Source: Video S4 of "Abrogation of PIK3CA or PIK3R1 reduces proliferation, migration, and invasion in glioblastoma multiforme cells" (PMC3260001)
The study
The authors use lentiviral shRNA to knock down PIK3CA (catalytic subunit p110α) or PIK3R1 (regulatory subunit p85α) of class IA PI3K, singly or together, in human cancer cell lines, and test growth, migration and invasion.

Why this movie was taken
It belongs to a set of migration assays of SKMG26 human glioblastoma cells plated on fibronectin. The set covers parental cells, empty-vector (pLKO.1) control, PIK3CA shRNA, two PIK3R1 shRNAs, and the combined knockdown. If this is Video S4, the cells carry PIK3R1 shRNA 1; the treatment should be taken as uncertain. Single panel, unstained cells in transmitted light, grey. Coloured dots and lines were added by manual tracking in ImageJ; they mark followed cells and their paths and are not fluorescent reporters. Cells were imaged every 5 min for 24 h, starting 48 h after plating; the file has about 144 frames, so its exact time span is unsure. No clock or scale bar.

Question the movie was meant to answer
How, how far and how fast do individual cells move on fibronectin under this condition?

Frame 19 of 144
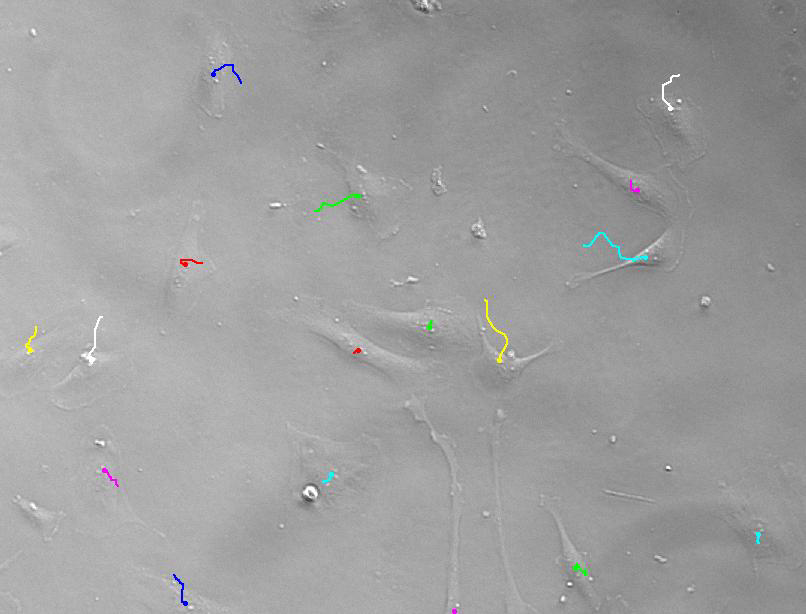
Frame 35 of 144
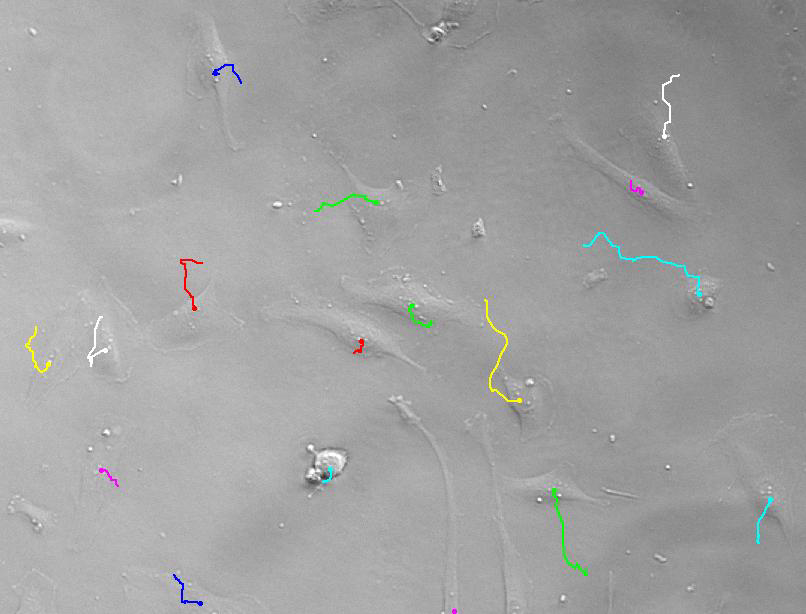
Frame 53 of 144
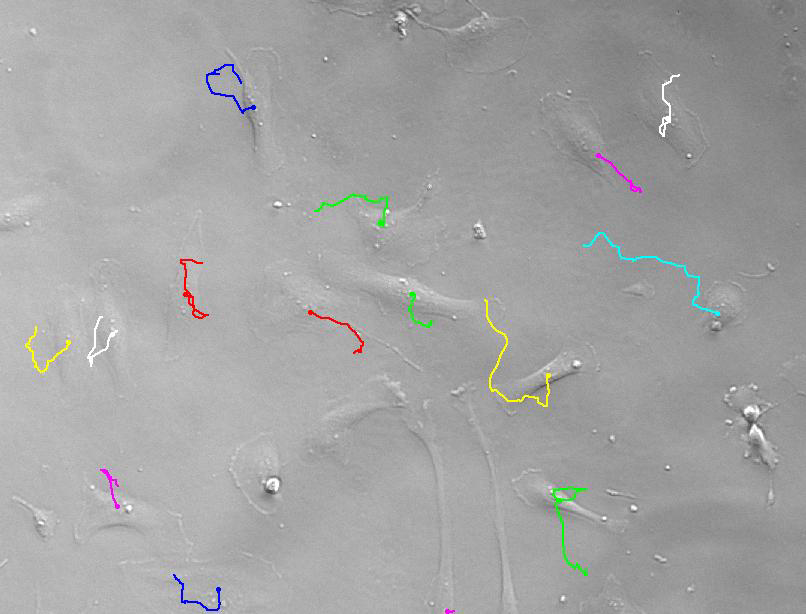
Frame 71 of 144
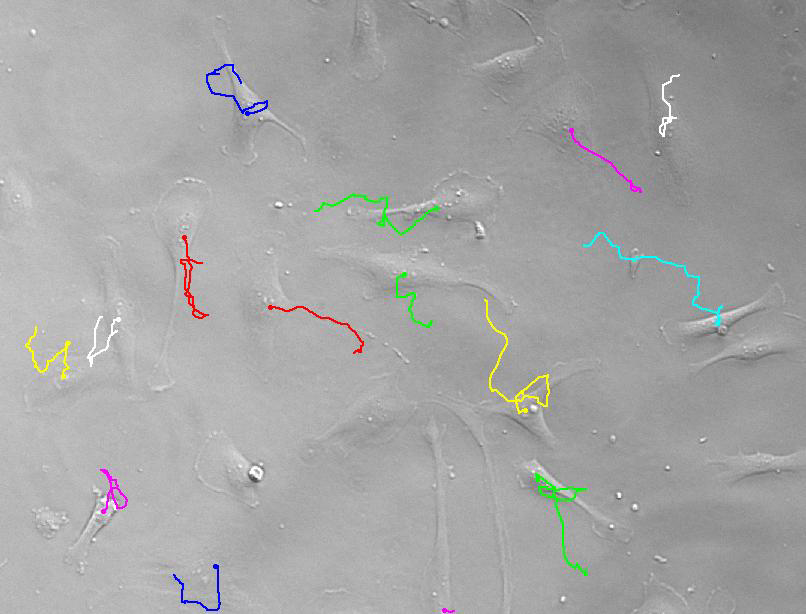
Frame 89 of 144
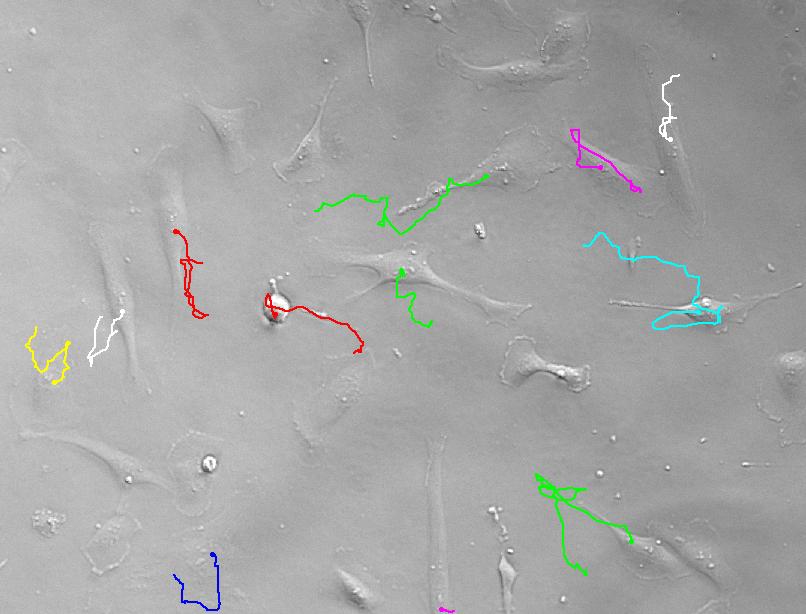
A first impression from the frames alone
A severed tail fragment contracts, re-spreads, crawls and reverses for about 60 frames, then rounds up. Seen: the long tail parts at about frames 30-32, the strip shrinks to a small patch by 35, spreads a miniature lamella and moves away from its origin until about 62. It then turns back, becomes rod-like and is a small immobile bright body from about 93. It ends close to the route its parent cell had taken. Known: cytoplasts and enucleated cells can polarise and migrate on flat surfaces. Inference: a fragment shed by ordinary tail rupture kept enough actin, adhesion and energy supply for hours of motility. The rounding may mark exhaustion. The return to the parent's route may be chance.

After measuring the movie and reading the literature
Torn-off cell tail crawls by itself
In one followed case, a strip of tail torn from a brain-tumour cell pulled itself together, crawled off like a tiny cell, then stretched back and forth, and about 60 frames after breaking off suddenly rounded up and stopped.

Limits first: there is no nuclear, actin or mitochondrial label, and one fragment (1 of 1) was followed from detachment to the end. What it does is seen; why is untested.

When a crawling cell pulls its body forward, its rear usually snaps back or leaves thin residue. Here one stuck rear became a small independent crawler. The cell right of centre drew out a long tail between frames 17 and 30. The neck broke at 30-31 as the body recoiled. The strip contracted to a patch within about three frames, sat still for some ten, then travelled 67 px almost straight (path 69 px, frames 44-57). At about 58 the front flipped. From then on the broad ruffling end changed from pole to pole, the length varied between about 27 and 66 px, and the centre stayed in a small area. At 91 it was a rod; at 93 a bright ball that hardly moved again (0.74 px per frame).

The first reader saw correctly, with two changes: the reversal began earlier, and the late phase is mainly shuttling. No fixed period could be shown, and part of the late centroid speed is shape change. Ending near the parent's route cannot be told from chance.

The tracked parent rounded and divided around frames 100-112, so it very probably kept the nucleus. Energy supply and exhaustion were not measured. Near-contact with the parent's edge at 85-88 is as open a cause of the collapse as fuel loss.

Other bodies give mixed support. In s011 a small body appears where a tail ended at 14-18 and changes shape until about 116, with little net travel; a passing cell covers it near 60, so its identity across that gap is inferred. In s012 one mobile body rounds at about 35-38 and another changes shape at 104-124; neither origin is clear. The main movie has one more, pinched off a beaded thread at about 119-120. None of these four repeats the whole sequence. File order suggests s011 and s012 are controls, so knockdown is probably not required, but labels are uncertain and rates were not compared.

The passages read in the paper do not mention fragments; Figure 6 plots velocity. The kind of event is known: blebbisomes form by one retraction and severing of a thin link, and move independently, in glioblastoma cells among others. What remains is the one-fronted crawl followed by pole switching and sudden rounding, in one unlabelled fragment. Next: nuclear, actin and mitochondrial labels, scoring fate against fragment size.

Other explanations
1. A small nucleated cell or micronucleated body: about 4%. For: no nuclear label. Against: by eye far smaller than spread cells, arises from a tail, and the parent later divides.
2. Passive movement (flow, tether, neighbour pulling): about 4%. For: a thread below resolution cannot be excluded, and neighbours' edges come close at 85-88. Against: fan-like front and pole switching while isolated; nearly no movement after rounding.
3. Floating debris taken for the fragment: about 2%. For: transient debris at 30, 60 and 61. Against: the fragment is present in every frame 56-87 viewed.
4. Dying blebbing fragment from the start: about 2%. For: beaded poles later and final rounding. Against: smooth fan during the early crawl.
Separate question, knockdown as cause: unlikely to be required, since small active bodies occur in s011 and s012, but file labels are uncertain and no rate per condition was obtained, so an effect on frequency is untested.

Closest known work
Nearest, opened: PMC11906356 (Blebbisomes, Nat Cell Biol 2025; passages read). Same: a single retraction event leaves part of a cell attached, the thin link is severed, and the nucleus-free organelle-rich body stays motile independently; reported in human lines including Gli36 glioblastoma and in normal cells; DIC movies of 7.8 h and 25 h; apoptosis-like fate described. Differs: defined by blebbing, average 10 µm, up to 20 µm. What is left as new: fan-like crawl, then pole switching, then sudden rounding in one fragment. Its movies were not viewed, so they may contain the same behaviour.
Abstract text only, from searches, not opened: PMC5206284 (model of lamellipodial fragments switching between stationary and moving states); PMC4552846 (needle-cut anucleate Dictyostelium and leukocyte fragments bleb); PMC7500557 (enucleated cells, nucleus may be dispensable for polarisation and 1D/2D migration); PMC12341899 (enucleated cells' migratory responses); PMC3972233 (whole U87 cells oscillate on fibronectin patterns).
Recalled leads, not opened: Albrecht-Buehler 1980 (microplasts), Verkhovsky 1999 (keratocyte fragments), Paluch 2005 (oscillating fragments), Headley 2016 (tumour cytoplasts).

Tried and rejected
First segmentation failed where the cyan track crosses the fragment (frames 70-91); redone with inpainting. First all-movie detector printed nothing; rewritten and linked. It recovers the target (frames 25-144) as the longest of 49 candidates in the main movie, but most of 276 candidates are track lines, dust rings, debris or lamella edges, and only the 30 longest per movie were viewed; no rate per condition is given. A fixed oscillation period was rejected: autocorrelations of x, y and length do not agree well. Homing to the parent's route: no test possible with one fragment. Speeds in micrometres: scale and interval unknown.

